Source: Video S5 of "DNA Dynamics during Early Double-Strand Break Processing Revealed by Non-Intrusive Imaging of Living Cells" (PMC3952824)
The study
The authors tag DNA in living budding yeast (Saccharomyces cerevisiae) with fluorescent bacterial ParB proteins, which form a spot at a short inserted sequence (INT). They cut chromosome III at the MAT locus with HO endonuclease, switched on by galactose, and follow the nearby DNA.

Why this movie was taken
It is an example of the streams used to track the INT2 spot, 3.4 kb from the cut site. Only ParB2-GFP is shown, in greyscale; it binds INT2 and unbound protein may also glow. The cell was classed as cut and resected (one DNA strand removed) at INT1, a red-labelled site 76 bp from the cut, not shown here. Genotype is not stated but is probably wild type, as the companion movies are wild-type uncut and yku70 mutant cells. One panel, single-plane spinning-disk imaging at 30°C, 50 frames of 200 ms, about 10 s in all; time since galactose not given. Scale bar 2 µm.

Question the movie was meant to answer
How does the tagged DNA near the break move over a few seconds, compared with uncut DNA?

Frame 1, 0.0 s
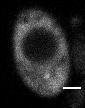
This budding yeast cell carries a broken chromosome III, with the DNA next to the break still marked by ParB2-GFP. ParB binds specific sites within INT2, then further copies assemble on the neighbouring duplex, so a short insert gathers enough protein to show as a spot without a long repeat array. HO endonuclease cuts at MAT; nucleases then remove the 5′ strand from the end, leaving single-stranded DNA that ParB cannot hold. The cell was classed as resected at INT1, 76 bp from the cut, yet one ParB2-GFP spot remains 3.4 kb away, so at least part of INT2 is probably still double-stranded.

The large dark compartment excluding the protein is almost certainly the vacuole. Unbound ParB2-GFP fills the surrounding cytoplasm, and the INT2 spot lies beyond the vacuole, toward one cell pole. The nucleus must surround the spot, but free protein on both sides of its envelope leaves its border unclear. The spot is only modestly brighter than this pool, which limits how precisely it can be located. No bud shows in this plane. The cell is about 10 µm long, but the uncut cells in the companion movies are also large, with vacuoles wider than this one, so its size is no sign of checkpoint arrest.

The stream will now test how far this locus wanders in seconds, as thermal and ATP-dependent forces jostle chromatin held by its chromosome and nuclear surroundings.

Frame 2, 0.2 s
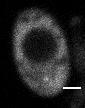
The INT2 locus has shifted within the cell: its ParB2-GFP spot now lies about 0.3 µm farther from the vacuole, while the vacuole and cell outline stay in place to within about 0.05 µm, so drift of the whole cell does not explain it. The locating error is also only about 0.05 µm, so the step is probably real. Thermal and ATP-driven jostling moves chromatin on this timescale, but this is a large step: repair foci tracked in other yeast would be expected to cover well under 0.1 µm in 0.2 s (PMC7924958). It may therefore include movement of the whole nucleus, which has no separate marker here. One step cannot show whether the break has made the DNA more mobile.

The spot also looks smaller and unevenly split. At this signal level, noise and compression could cause that, as could the locus shifting in depth. It is not evidence that INT2 has separated into two copies, or that resection has stripped off ParB2.

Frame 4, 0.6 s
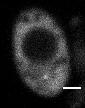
The INT2 locus has turned back: its ParB2-GFP spot now lies about 0.25 µm closer to the vacuole, while the vacuole and cell outline have barely moved. Most of that return, about 0.2 µm, took place in the first 0.2 s, and the spot then moved less than 0.1 µm. It did not retrace its path exactly and lies nearly 0.2 µm to one side of where it began, away from the brighter cytoplasmic flank. The locus is therefore not travelling steadily in one direction. Chromatin behaves this way when it is jostled inside a viscous, elastic chromosome, because neighbouring segments tend to pull a displaced one back. The excursion is several times the locating error, but rocking of the whole nucleus remains possible, so the reversal does not yet show confinement by the break or its repair proteins.

ParB2-GFP again forms one compact spot, which supports reading the earlier split as noise or a shift in depth. Enough ParB2 remains bound at INT2 to mark it, with no visible sign of resection removing it over this interval.

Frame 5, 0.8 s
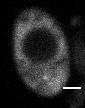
The INT2 locus has barely moved. Its ParB2-GFP spot lies about 0.1 µm farther from the vacuole, a step close to the error of locating so faint a spot. After the larger out-and-back displacement, the broken chromosome is again showing only small local motion. This fits a locus held by its chromosome fibre and surroundings, though under a second of tracking is too short to measure confinement or separate chromatin motion from nuclear rocking.

The spot is also slightly dimmer and more spread out. INT2 has perhaps shifted a little out of the focal plane, or moved during the exposure, but noise alone could do this. Resection is an unlikely cause: in other work it advances at about 4 kb per hour (PMC2877739), only about a base per second, so it could hardly strip ParB2 visibly from INT2 in 0.2 s.

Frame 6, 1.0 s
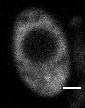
The INT2 locus has probably made another larger step, this time mostly sideways across the cell's long axis. The centre of its ParB2-GFP signal lies about 0.3 µm from its last position, toward the flank with the brighter cytoplasm, and only slightly farther from the vacuole. The vacuole and cell outline stay nearly fixed, so drift of the whole cell is again a poor explanation. The change of direction suits random jostling of chromatin better than steady transport, although a shift or turn of the nucleus could carry the locus too. The quiet step at 0.8 s therefore did not mean that the locus had settled into small motion.

ParB2-GFP now forms a broader, patchy signal. INT2 may have moved during the exposure or out of focus, but noise and compression could also break up so faint a spot, so its centre, and the step length, are uncertain. The patches are not evidence that INT2 has split or been resected.

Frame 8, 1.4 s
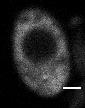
The INT2 locus has moved back away from the brighter cytoplasmic flank, undoing the whole of its sideways excursion. Its ParB2-GFP spot moved about 0.1 µm by 1.2 s and roughly 0.25 µm more by 1.4 s, mostly sideways and slightly toward the vacuole, whose position barely changed. Because the spot was still displaced at 1.2 s, when it was compact and well defined, the sideways step at 1.0 s was probably real and not just a misplaced centre. This second reversal fits chromatin held elastically by its own fibre and surroundings, though a random walk reverses too, and nuclear rocking would look the same.

ParB2-GFP brightened into one clear spot at 1.2 s, then looked smaller and dimmer at 1.4 s. That recovery argues that ParB2 had not been lost from INT2 when the signal was patchy; the fading that followed is more likely noise or a change in depth than resection.

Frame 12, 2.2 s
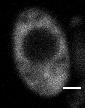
The INT2 locus stayed almost in place for 0.6 s, then stepped about 0.3 µm, mostly sideways toward the brighter cytoplasmic flank and partly toward the vacuole. From 1.4 to 2.0 s its ParB2-GFP spot moved by no more than about 0.1 µm per frame and crept about 0.1 µm toward the vacuole, so most of the net displacement came in the last 0.2 s. The cell outline and vacuole held nearly still. A chromatin segment jostled among its neighbours can pause and jump like this by chance, so the pause need not mean that repair proteins anchored the broken DNA. Nuclear rocking remains possible, and the step length is less certain because the spot was patchy at 2.0 s and faint at 2.2 s.

ParB2-GFP was compact and bright at 1.6 and 1.8 s, so the fading at 1.4 s was not lasting loss from INT2. The renewed dimming probably also reflects depth, motion during the exposure or noise. The locus has so far stayed in one small region beyond the vacuole, as expected if chromatin tethering or the nuclear boundary limits it, though two seconds cannot prove confinement.

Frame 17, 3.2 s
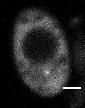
The INT2 locus has worked its way about 0.2 µm closer to the vacuole, in small uneven steps. Its ParB2-GFP spot moved roughly 0.1 µm by 2.4 s, and later steps were also about 0.1 µm or less, slipping back slightly at 2.8 s before approaching again. Together with the approach before 2.2 s, they add up to a slow net drift toward the vacuole of nearly 0.5 µm since 1.4 s, so the locus may be exploring a new part of its nuclear neighbourhood. The vacuole and cell outline barely moved, but a shift or turn of the nucleus could produce the same drift, and a random walk can run one way for a second or two by chance.

ParB2-GFP became bright and compact from 2.6 s and stayed clear, probably because INT2 returned toward focus. That recovery supports reading the dimming at 2.2 s as reversible, with no visible loss of bound ParB2 to resection.

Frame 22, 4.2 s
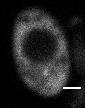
The INT2 locus made one more move toward the vacuole, then turned and began to back away. Its ParB2-GFP spot stepped about 0.15 µm closer by 3.4 s, its nearest approach so far, and hardly moved by 3.6 s. It then slid about 0.15 µm away from the brighter cytoplasmic flank by 3.8 s, and by 4.2 s was again as far from the vacuole as at 3.2 s. The net displacement was only about 0.15 µm, nearly all sideways. The earlier drift now looks more like a chance run of a random walk, or a slow nuclear shift that ended, than sustained transport. The locus has not returned to its starting region, so chromatin seems able to linger in one neighbourhood after moving there, although one second does not show new anchoring.

The largest steps here were about half the size of the jumps before 2.4 s. Those jumps were several times the locating error, so the contrast is probably real, though chance could produce it. At 4.2 s ParB2-GFP is dimmer and elongated; similar fading has reversed before, so it is not evidence of loss to resection.

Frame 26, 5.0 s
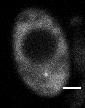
The INT2 locus is moving back away from the vacuole, undoing part of its earlier approach. Its ParB2-GFP spot moved about 0.15 µm, mostly outward, by 4.4 s. It then shifted a similar distance outward and toward the brighter cytoplasmic flank by 4.6 s, when it was broad and its centre uncertain. By 5.0 s it had slid back sideways in steps near 0.1 µm while nearly keeping its distance from the vacuole, leaving it about 0.2 µm farther out than at 4.2 s. The vacuole and cell outline barely moved.

This reversal weakens the earlier suggestion that the locus had lingered in a new neighbourhood. Probably it is wandering to and fro within one small territory, held by its chromosome fibre and the crowded nucleus, though slow nuclear rocking or an unconfined random walk could also do this.

ParB2-GFP is bright and compact again, so the dimming at 4.2 s was reversible and INT2 shows no lasting loss of bound protein.

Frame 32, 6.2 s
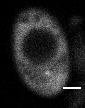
The INT2 locus made a brisk out-and-back excursion, then settled into smaller steps. Its ParB2-GFP spot barely shifted by 5.2 s, jumped about 0.25 µm away from the vacuole by 5.4 s, and returned about as far by 5.6 s. It then moved only about 0.1 µm per frame, ending roughly 0.2 µm from its 5.0 s position, mostly toward the brighter cytoplasmic flank and only slightly closer to the vacuole. The vacuole and cell outline stayed nearly still.

The spot was compact at 5.4 s and the jump was several times the locating error, so a large step like this is probably real movement. The quick return fits a chromatin segment pulled back by its own fibre and neighbours, supporting the idea of wandering within a small territory, although nuclear rocking could mimic it.

ParB2-GFP became elongated at 5.2 s and broad at 6.0 s but stayed visible, so INT2 again shows no lasting loss of bound protein.

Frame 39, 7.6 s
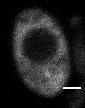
The INT2 locus stayed within a patch about 0.25 µm across for this 1.4 s, moving to and fro by up to about 0.2 µm. Its ParB2-GFP spot shifted about 0.1 µm toward the brighter cytoplasmic flank by 6.4 s and less than that by 6.6 s. It stepped nearly 0.2 µm away from that flank and toward the vacuole by 6.8 s, bounced back about 0.2 µm by 7.0 s, and moved in again by almost as much by 7.2 s. From there it moved outward by about 0.1 µm per frame, ending about 0.1 µm farther from the vacuole than at 6.2 s, while the vacuole and cell outline stayed nearly still.

No jump matched the brisk excursion at 5.4 s, which looks like an occasional event, not a lasting rise in mobility. Repeated reversals still suit chromatin restrained by its fibre and neighbours, but one track alone cannot show whether the break altered that restraint.

ParB2-GFP was bright at 7.4 s, then broad and dim at 7.6 s. Motion during the exposure, a depth change or noise explains so quick a fade better than resection, and makes the last position less certain.

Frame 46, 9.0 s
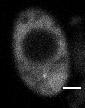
The INT2 locus became livelier, with larger to-and-fro steps, then ran sideways, away from the brighter cytoplasmic flank. Its ParB2-GFP spot shifted about 0.15 µm away from that flank by 8.0 s. By 8.2 s it had swung back toward the flank and the vacuole, by nearly 0.3 µm, though it was then elongated and dim and its centre is uncertain. It moved outward by about 0.2 µm in each of the next two frames, reaching by 8.6 s a position roughly 0.15 µm farther from the vacuole than at 7.6 s. Two successive sideways steps of about 0.15 and 0.25 µm then left it 0.35 to 0.4 µm from its 7.6 s position. The vacuole and cell outline barely moved.

The locus is therefore not held to the patch about 0.25 µm across that it occupied before 7.6 s; any confining territory must be larger. Two steps in one direction can arise by chance in jostled chromatin, though nuclear turning could carry the locus too, so they do not demonstrate directed transport.

ParB2-GFP was compact and bright at 9.0 s, which makes this endpoint fairly reliable and shows that the fade at 7.6 s was reversible, with no lasting loss to resection.

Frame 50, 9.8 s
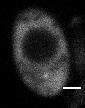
The INT2 locus reversed its sideways run, then finished the stream with smaller to-and-fro steps. Its ParB2-GFP spot moved about 0.25 µm back toward the brighter cytoplasmic flank by 9.2 s, then shifted back and forth by about 0.15 µm or less per frame, ending only 0.1 to 0.15 µm from its 9.0 s position. The vacuole and cell outline barely moved. This quick reversal weakens the case for directed transport and suits chromatin pulled back by its fibre and neighbours, or nuclear rocking.

ParB2-GFP was elongated at 9.4 s and very faint at 9.6 s, making those positions uncertain, but it was clear again at 9.8 s. INT2 therefore kept detectable ParB2 to the end, as expected if resection crosses only about ten bases in this time. The spot averaged somewhat dimmer in the last two seconds than in mid-stream; bleaching, which also dimmed the whole cell by about 5%, and a change in depth are likelier reasons than resection.

The study reported a transient reduction of local mobility near the break during early resection (PMC8872016). This single track fits restrained wandering but cannot show that the break tightened it.

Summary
In this yeast cell, ParB2-GFP bound at INT2 reports how chromatin 3.4 kb from an HO break is jostled by thermal and probably ATP-driven forces. The single spot stayed in the cytoplasm-rich region beyond the vacuole throughout, presumably inside an unseen nucleus. It stepped out and back early (0.2 to 1.4 s), drifted about 0.7 µm toward the vacuole between 0.8 and 3.4 s, then slowly backed away. It made a brisk out-and-back excursion at 5.4 s, stayed local until 7.6 s, became livelier from 8.2 s, ran sideways by 9.0 s and reversed by 9.2 s. It ended only about 0.15 µm from its starting point. The cell outline and vacuole barely moved, so whole-cell drift explains little. Repeated reversals suit chromatin restrained by its fibre and surroundings, although nuclear rocking or an ordinary random walk could contribute. Fading was followed by recovery, and the slight dimming at the end probably reflects bleaching or depth, so nothing points to ParB2 loss by resection, which would cross only about ten bases in this time.

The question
The movie answers this partly. INT2 moved a median of about 0.12 µm per 0.2 s, with about one step in five above 0.2 µm, and in the plane covered roughly 0.85 µm along the cell by 0.5 µm across it. The frames at 0.2 and 3.4 s mark its extremes along the cell, 5.4 to 5.6 s shows a quick return, and 0.0 and 9.8 s show how little net displacement remained. Dim frames such as 2.2, 8.2 and 9.6 s give uncertain positions.

The companion wild-type uncut cell, tracked in the same way and assuming the same frame interval, moved almost identically: a median step of about 0.12 µm, a mean square displacement after 1 s of 0.06 against 0.07 µm² here, and a similar overall spread. This pair therefore shows no visible tightening or loosening by the break. The reduced local mobility reported for early resection (PMC8872016) is a population result that one 10 s track per condition, without a nuclear marker, can neither confirm nor contradict.

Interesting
First, the locus ranged farther along the cell's long axis than sideways, whereas the uncut cell's locus showed no such preference. Tethering, nuclear shape or nuclear rocking could cause this, but simulated subdiffusive tracks of the same length are at least this elongated about one time in ten. Confidence is low; tracking INT2 with a nuclear-envelope or spindle-pole marker, in three dimensions, would help.

Second, quiet spells (2.4 to 4.2 s) alternated with lively ones (0.0 to 1.4 s, 8.2 to 9.2 s). The larger steps exceed the locating error, but shuffling the order of the steps often gives runs as uneven, so switching between looser and tighter states of the fibre is not needed to explain them. Longer tracks from many cut and uncut cells would test it.

Third, displacement grew more slowly than in free diffusion (exponent near 0.6 in both the cut and the uncut cell), close to the 0.5 to 0.6 reported for yeast loci (PMC5414205, PMC9489209) and expected of a jostled polymer. The cell's size, about 10 µm long with a vacuole nearly 4 µm across, needs no checkpoint explanation, because uncut cells in the companion movies are similarly large.

